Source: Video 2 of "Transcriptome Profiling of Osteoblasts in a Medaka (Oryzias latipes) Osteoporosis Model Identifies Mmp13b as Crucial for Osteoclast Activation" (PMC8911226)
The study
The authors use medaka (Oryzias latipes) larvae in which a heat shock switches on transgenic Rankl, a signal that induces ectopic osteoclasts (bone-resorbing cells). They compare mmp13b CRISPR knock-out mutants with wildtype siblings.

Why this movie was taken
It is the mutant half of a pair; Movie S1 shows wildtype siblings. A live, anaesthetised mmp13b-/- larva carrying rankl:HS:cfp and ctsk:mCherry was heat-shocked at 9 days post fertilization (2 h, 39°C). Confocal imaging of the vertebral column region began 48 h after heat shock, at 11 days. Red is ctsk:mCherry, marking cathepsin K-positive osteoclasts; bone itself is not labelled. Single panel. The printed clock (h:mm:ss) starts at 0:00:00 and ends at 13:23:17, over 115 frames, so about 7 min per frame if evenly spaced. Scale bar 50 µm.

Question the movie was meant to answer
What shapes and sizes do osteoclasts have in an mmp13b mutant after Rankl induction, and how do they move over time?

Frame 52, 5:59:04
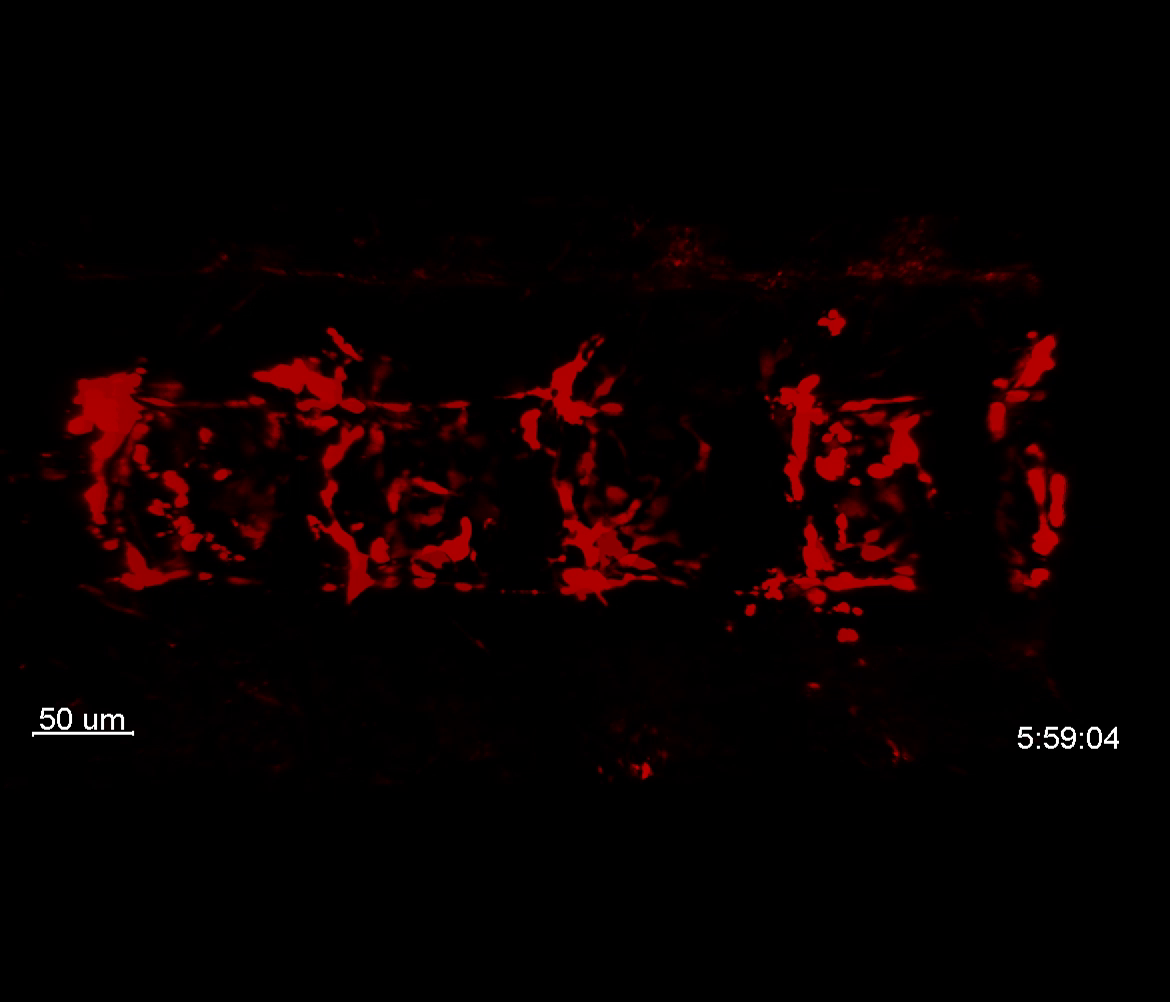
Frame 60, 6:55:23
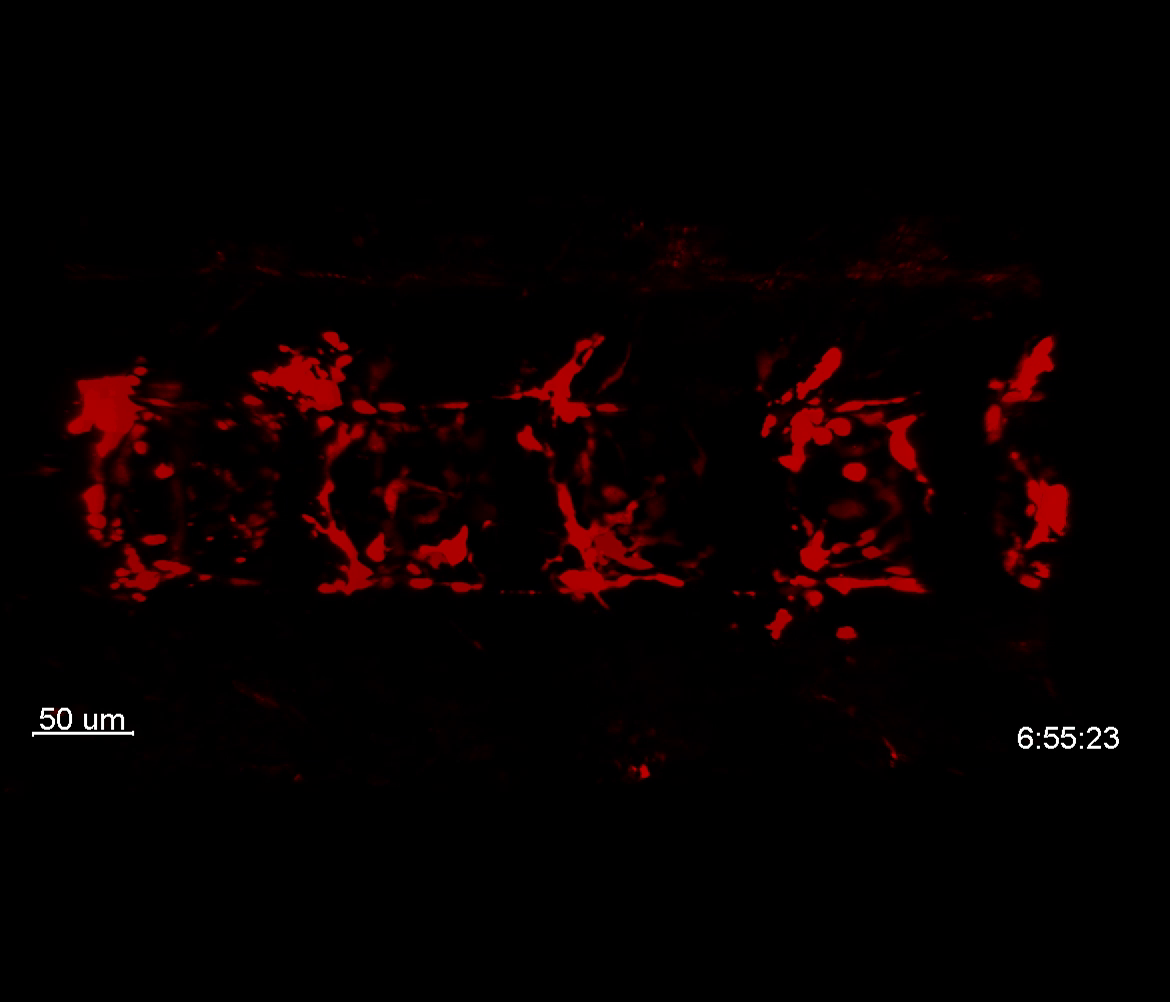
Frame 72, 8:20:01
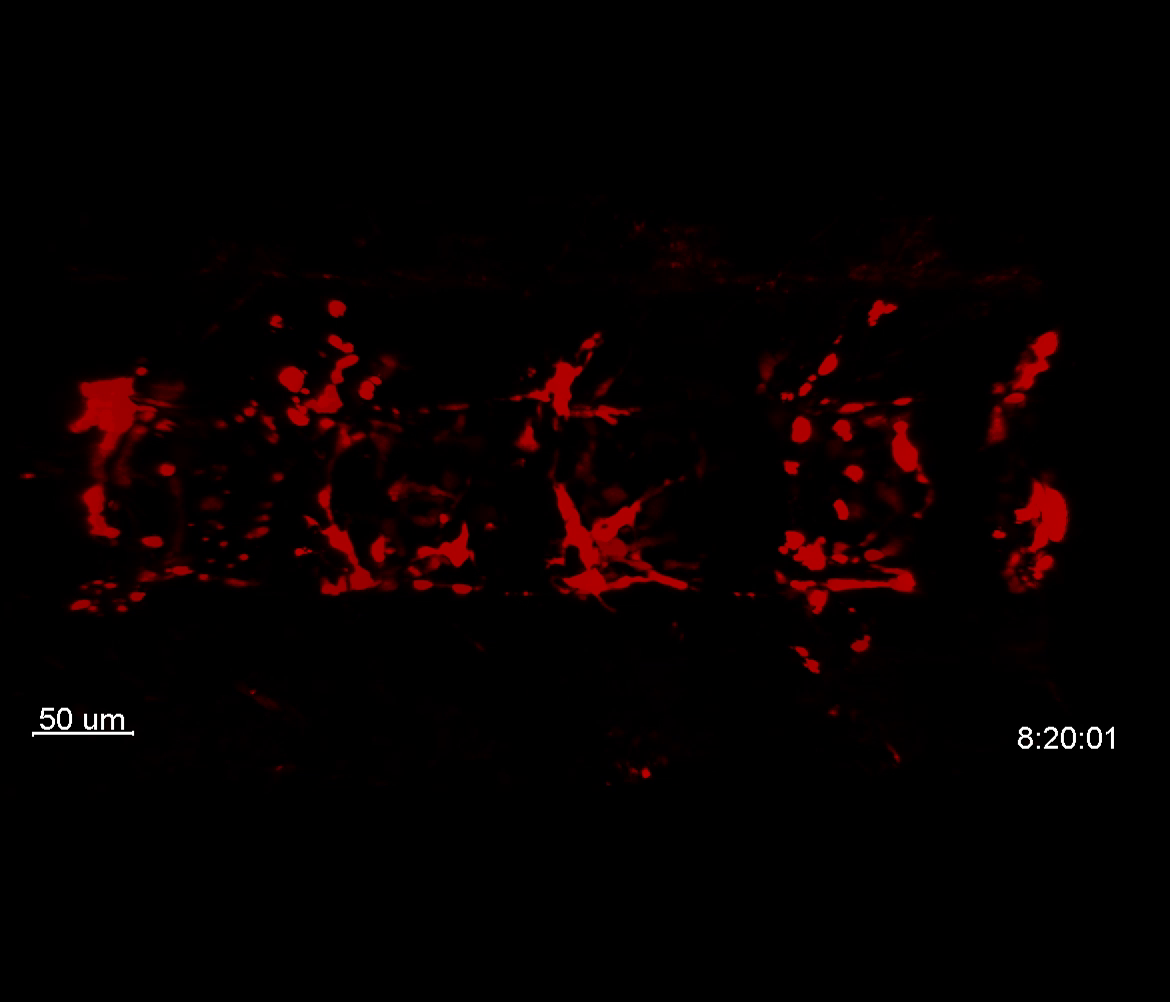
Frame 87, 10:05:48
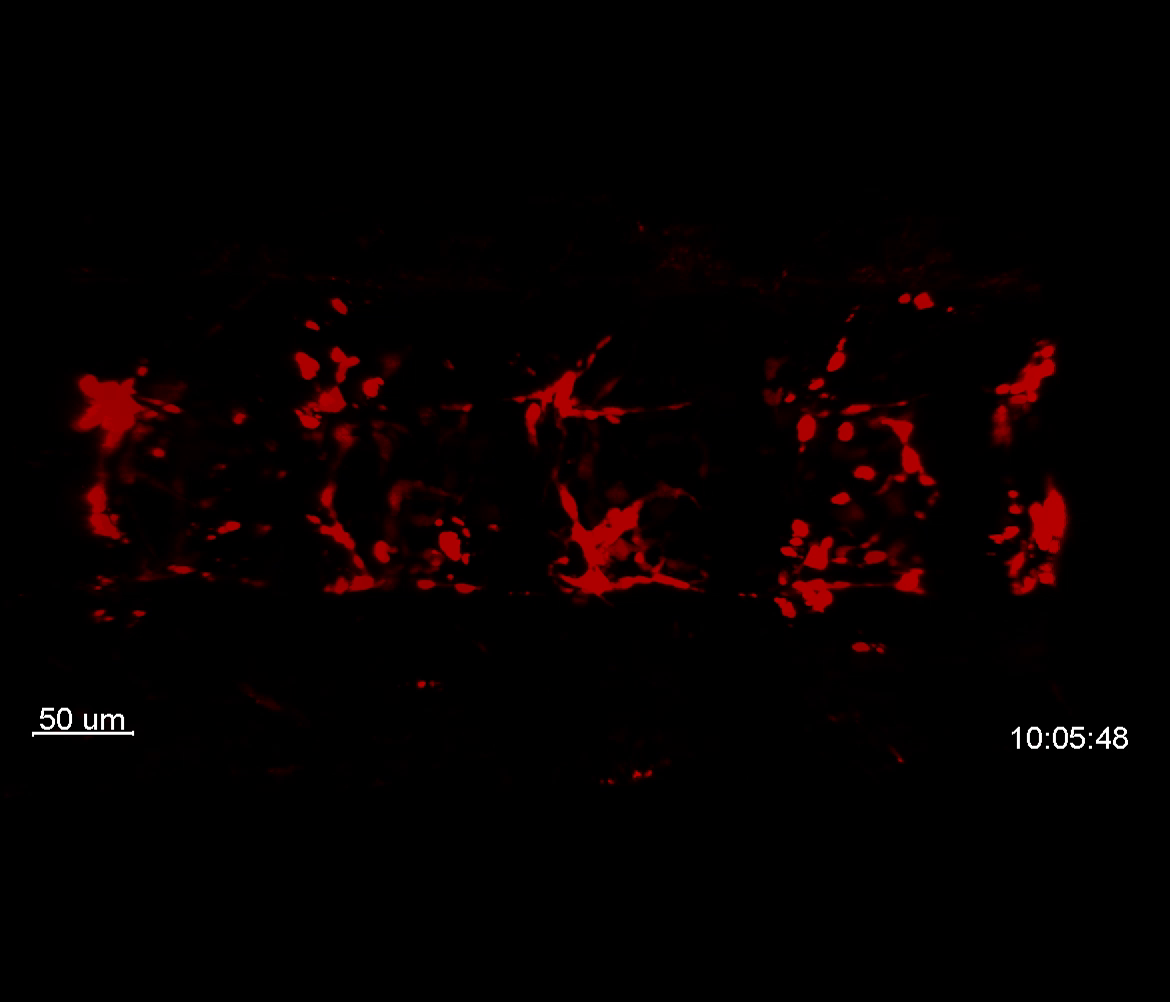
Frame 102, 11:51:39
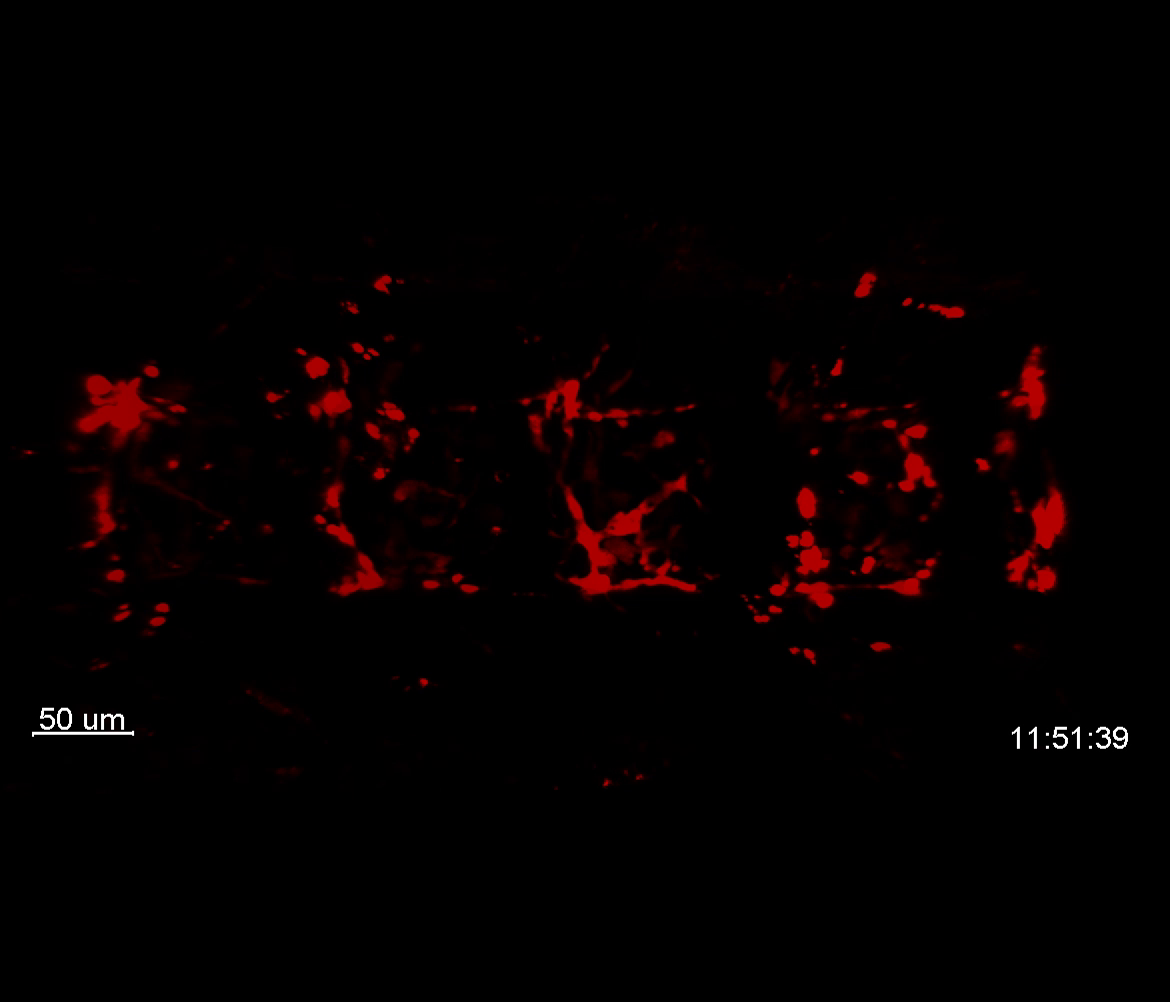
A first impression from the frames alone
Several small pieces spread ventrally and then return together, as if carried by one unseen cell. Frames: the pieces below the centrum scatter ventrally by about 7:09-7:58 and later gather again at the ventral margin over a short interval. Independent crawling cells would not be expected to reverse together. Inference: one macrophage holding several engulfed mCherry pieces, or one osteoclast whose thin cytoplasm falls below detection, would produce grouped motion. A shared chemical cue is the alternative. This bears on whether the bodies are living osteomorph-like cells or cargo.

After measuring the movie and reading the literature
Some scattered red pieces regroup, then travel back
Below one vertebra of a mutant fish larva, red pieces from bone-resorbing cells spread out and paused; two small clusters went back at different times, one clearly after drawing together into one body, while a third piece stayed behind, and whether these are living cells or debris carried by another cell is untested.

No label in this film can show what the red pieces are, so the proposed unseen carrier cannot be tested directly. What can be tested is how the pieces move.

In this Rankl-induced mmp13b mutant, osteoclasts break into many small bodies. Below one vertebra, a compact body at frame 60 stretches into a 27 µm beaded string and parts into an upper and a lower group. The lower group stays almost in place for about an hour as two or three pieces. They then close into one strand, round up, and make two 16 µm steps back to the margin, about 38 nm/s. The upper group had gone back about three frames earlier, splitting once more on the way. A larger body on the right stayed. So 2 of 3 ventral units returned, at different times. One cell carrying all the pieces is contradicted; one cell per group remains possible. Drift and repeated frames do not explain it.

Across the film, 4 of 7 detached units that I followed returned or rejoined others and 3 did not, a set chosen by eye. One of them, a dorsal body, left its parent, became lobed, and came back to meet it with near-additive area, 1382 expected and 1375 px observed. Overlap would give the same sum, so fusion is not shown.

Several measurements speak against a single-cell reading. Neighbouring bodies did not share direction in either movie, with a test that recovered planted pairs but loses merging ones. No faint bridge was found. The lower group's area fell by about 28-33%, and the dorsal body's area varied from 322 to 493 px. The return was faster than the 2-8 nm/s reported for osteoclasts.

I lean to small living ctsk-positive cells with unseen thin parts (about 45%), narrowly ahead of debris inside mobile macrophages (about 38%), which are known to clear dying osteoclasts in this model at this stage.

No return was seen in the wildtype movie, sampled every fourth frame, but detached bodies occur there too. With one fish of each genotype, no link to Mmp13b can be drawn.

The source paper measures size, roundness and speed; I found no mention of return in the passages and figures viewed. Osteoclast parts that separate, return and fuse are known in culture, and RANKL-driven recycling in mice. What is left is a candidate fish example needing nuclear, membrane and macrophage labels in 3D.

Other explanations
(1) About 38%: osteoclast debris inside separate mobile mCherry-negative macrophages. For: in this medaka model osteoclasts die from 35 h after heat shock and macrophages engulf them, including at the neural arch, and undifferentiated macrophages stay highly mobile; the fast return and the 28-33% area fall fit; the field is breaking into rounded bodies. Against: pieces lengthen and join into one strand, and stay about as bright as neighbouring cells (weak, because display is clipped).
(2) About 15%: independent cells or fragments responding to one cue, or crossing in projection. For: no bridges; no movie-wide co-movement; the right-hand body ignored the return; the upper group split again at frame 71. Against: the lower pieces closed up just before one rapid move.
(3) About 2%: drift, focus or repeated frames. Against: checks.
Photodamage during long imaging could cause the fragmentation under any of these; untested.

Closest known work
Nearest: PMC3349023 (Jansen 2012, opened in passages): cultured osteoclasts form compartments joined by thin tubes, move apart and back together; just-separated bodies can return and fuse again. Same: beaded chain, separation, regrouping. Differs: culture, visible tubes and nuclei.
PMC7938889 (McDonald 2021, opened in part): RANKL-driven fission in living mouse into motile daughters >5 µm, total volume preserved, which fuse with neighbours or each other; apoptotic fragments <5 µm, non-motile, vanished. Differs: mouse, two markers, 3D.
PMC7657398 (Phan 2020, opened in part): same medaka model and stage; macrophages engulf dying osteoclasts; differentiating osteoclasts fuse. No grouped return in the passages read.
PMC4770141 (Yu 2016, opened in passages): medaka osteoclasts under bisphosphonates; nothing similar in the passages read.
Left as new: only a candidate fish example of pieces leaving the vertebra, regrouping and returning, with cell identity unknown.

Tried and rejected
Pairwise direction correlation, two linking gates: no short-range co-movement in either movie. The 25 px gate could not link the decisive 33 px step (7 of 200 planted pairs); the 45 px gate recovered 185 of 200. Negative values at 0-8 µm with the narrow gate (-0.43, n=28) probably reflect splitting and merging. Low-threshold search for a bridge: none consistent. A dim process pointing at the lower group in frames 64-70: contact not shown. Late pair at frames 92-94: origin not linked. Earlier claim of no area loss was dropped: areas change by up to about a third or more. Detached-body count as a mutant-specific sign was rejected: wildtype has them too, and its signal dims.

